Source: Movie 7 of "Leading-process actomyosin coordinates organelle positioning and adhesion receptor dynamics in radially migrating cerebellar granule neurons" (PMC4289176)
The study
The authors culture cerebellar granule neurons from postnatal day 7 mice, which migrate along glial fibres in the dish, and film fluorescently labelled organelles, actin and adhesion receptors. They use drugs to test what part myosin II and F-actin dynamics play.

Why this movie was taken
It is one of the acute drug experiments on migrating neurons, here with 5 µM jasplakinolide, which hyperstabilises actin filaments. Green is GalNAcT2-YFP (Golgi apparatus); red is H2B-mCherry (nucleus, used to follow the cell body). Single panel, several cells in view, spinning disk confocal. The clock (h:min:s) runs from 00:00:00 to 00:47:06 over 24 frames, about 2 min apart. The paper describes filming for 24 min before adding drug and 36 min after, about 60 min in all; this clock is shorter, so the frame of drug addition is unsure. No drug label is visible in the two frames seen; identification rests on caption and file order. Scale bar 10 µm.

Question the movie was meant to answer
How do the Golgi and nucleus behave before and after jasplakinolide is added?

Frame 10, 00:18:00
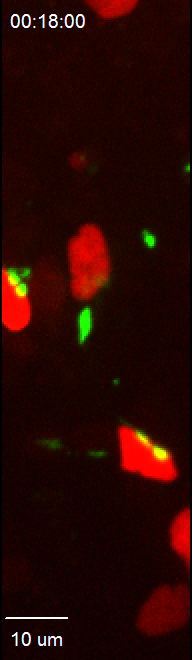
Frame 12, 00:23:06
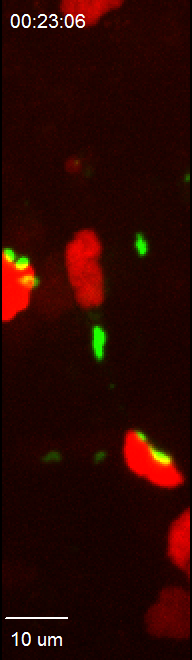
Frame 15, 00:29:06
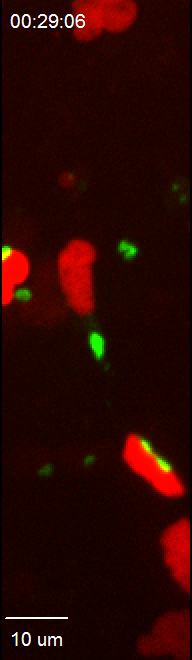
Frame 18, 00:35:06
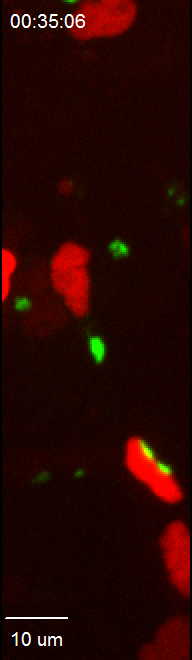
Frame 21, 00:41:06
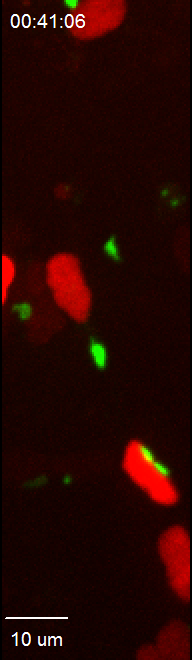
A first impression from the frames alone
Several nuclei become notched or lobed within the same few minutes, just after the likely drug addition. Seen: the uppermost nucleus gains a flank notch (frames 11-12), the rounder nucleus a deep notch (13-15), the lower nucleus an indentation beside its Golgi (12-13), the nucleus entering from behind looks two-lobed (12-15), and the bottom-corner nucleus becomes irregular (13 on). Most were smoother earlier, and some smooth again (entering nucleus by about frame 16-17, uppermost by 21). The notes treat each notch as a local event. Inference: near-synchrony in migrating and non-migrating cells suggests a shared cause, such as stabilised perinuclear actin squeezing nuclei, later relaxing. An osmotic or mechanical jolt from adding medium, or a change of focal plane, could do the same.

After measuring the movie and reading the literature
Nuclei dent near drug addition; cause unproven
Some neuron nuclei become more dented in the minutes around addition of an actin-stabilising drug, but comparable dents occur without the drug and no vehicle control was filmed, so the movies cannot show that the drug dents them.

First, what could not be tested: the movies include no vehicle addition, no actin marker with the nuclei, and no raw stacks. The cause of the dents is therefore open.

Granule neurons have soft nuclei. The first reader saw several dented soon after jasplakinolide was probably added and suggested a shared squeeze. Addition most likely falls at the clock skip between frames 10 and 11, consistent with Fig 2A.

The observation is partly right. In 4 of 5 nuclei with a baseline, the deepest concavity in frames 11-15 exceeds anything in frames 1-10; the right-edge nucleus is the exception. Quality differs. The uppermost nucleus, fully in view, rises from a mean of 0.44 to 0.71 um and recovers to 0.33. The lower rises for two frames only. The rounder reaches about 1.0 um but is saturated and cropped. The corner nucleus was already notched at the start, and the entering nucleus was too little in view to say it was smooth. Peaks are not simultaneous: 2 of 5 fall in frames 11-15, the rest at 3, 19 and 24.

Notching also occurs without the drug: 0.84 um in Movie 6 before blebbistatin, up to 0.91 um in Movie 10, probably pre-drug, and by eye in Movie 17's upper nucleus from its first frames. These favour ordinary deformation.

Some results go against that reading. Re-measured, Movie 17's dim nucleus jumps from at most 0.84 um to 1.49 and 1.95 um at 22:47-24:46, and stays more lobed. A second nucleus meets it at that moment, and the addition frame is unmarked, so contact and drug cannot be separated. Projected area also falls in all 3 jasplakinolide nuclei measured reliably, but not in the one migrating blebbistatin nucleus, which shows no shape step despite a similar clock gap. Integrated red falls with area in the two main-movie nuclei, so rotation or depth change remains possible.

The passages and figures examined report movement, not nuclear shape; Figs 2A and 6A skip the relevant minutes. The nearest opened paper, PMC7080992, already describes extensive nuclear deformation in migrating neurons. What would be new is an acute jasplakinolide effect; I found none in print.

I keep ordinary local deformation as the best reading, at about 50%, by inference. A drug effect is about 22%. The claim covers six nuclei here and one in Movie 17, nothing wider.

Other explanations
1. Stabilised actin (or its loss of turnover) deforming nuclei: about 22%, raised after a check. For: rise in 4 of 5 main nuclei and 1 of 1 in Movie 17; area fall 3 of 3; no step in the Movie 6 migrating nucleus. Against: right-edge nucleus; lower nucleus only two frames; uppermost smooths while drug should still be present; notching before drug; no actin marker; Movie 17 rise coincides with nuclei meeting.
2. Focus, rotation or projection: about 16%. For: integrated red falls with area in both main nuclei. Against: 13-section, 10 um stacks were collected; a 1 um deep notch is hard to get this way.
3. Osmotic or mechanical jolt from adding medium: about 12%. For: clock gap and background step. Against: Movie 6 has a similar gap (18:25 to 21:15) with no step (0.46 to 0.41 um), one nucleus only; peaks spread over frames. No vehicle test.
4. Contact with neighbour or Golgi, a form of the best explanation: a dim Golgi spot lies beside the rounder notch at 13-15, and in Movie 17 folding begins as nuclei meet. Adjacency in projection does not prove contact.

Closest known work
Nearest opened: PMC7080992 (passages): review stating that nuclei of migrating neurons deform extensively when passing constrictions and that young neurons have low lamin A/C. Same: deformable neuronal nuclei. Left as new, if real: a rise in notching and fall in area within minutes of jasplakinolide.
PMC10076026 (opened, passages): blebbistatin or soft gels give nuclear invagination in mesenchymal stem cells. Same: invagination under a cytoskeletal drug. Differs: cell, drug, less rather than stabilised actomyosin.
PMC9403840 (opened, passages): actin stabiliser miuraenamide A slows RPE-1 cells and shifts nuclear position; passages do not report lobing.
PMC5331215 (opened): same cell type, no match for jasplakinolide or nuclear morphology in the passages returned. PMC11310688 (opened): no match for deformation.
PMC4796365, PMC5527285 (not opened, abstracts): perinuclear actin deforms dendritic-cell nuclei; actomyosin drives nuclear dysmorphia in cancer cells; leads only.
No acute jasplakinolide lobing of neuronal nuclei found in searches, which cover titles and abstracts of open papers only.

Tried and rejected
Fixed-threshold solidity replaced by thresholds relative to each nucleus. Tracks that merge touching nuclei (Movie 17; Movie 11) not used as numbers. Movie 17 was re-segmented: dim-nucleus contours look sound; upper-nucleus contours follow internal texture, so its depths are rejected and it is described by eye. 'Drug freezes notches' rejected as specific: frame-to-frame shape change falls in the uppermost nucleus (median 0.169 to 0.076) but also with blebbistatin (0.136 to 0.047); the lower nucleus falls only later (0.117, 0.112, then 0.046). Rounder-notch position jumps sides at frames 11-12 and 17-18; only depth at 13-16 trusted. The 4-of-5 count compares a 5-frame with a 10-frame maximum and pools cropped nuclei; no significance is claimed.

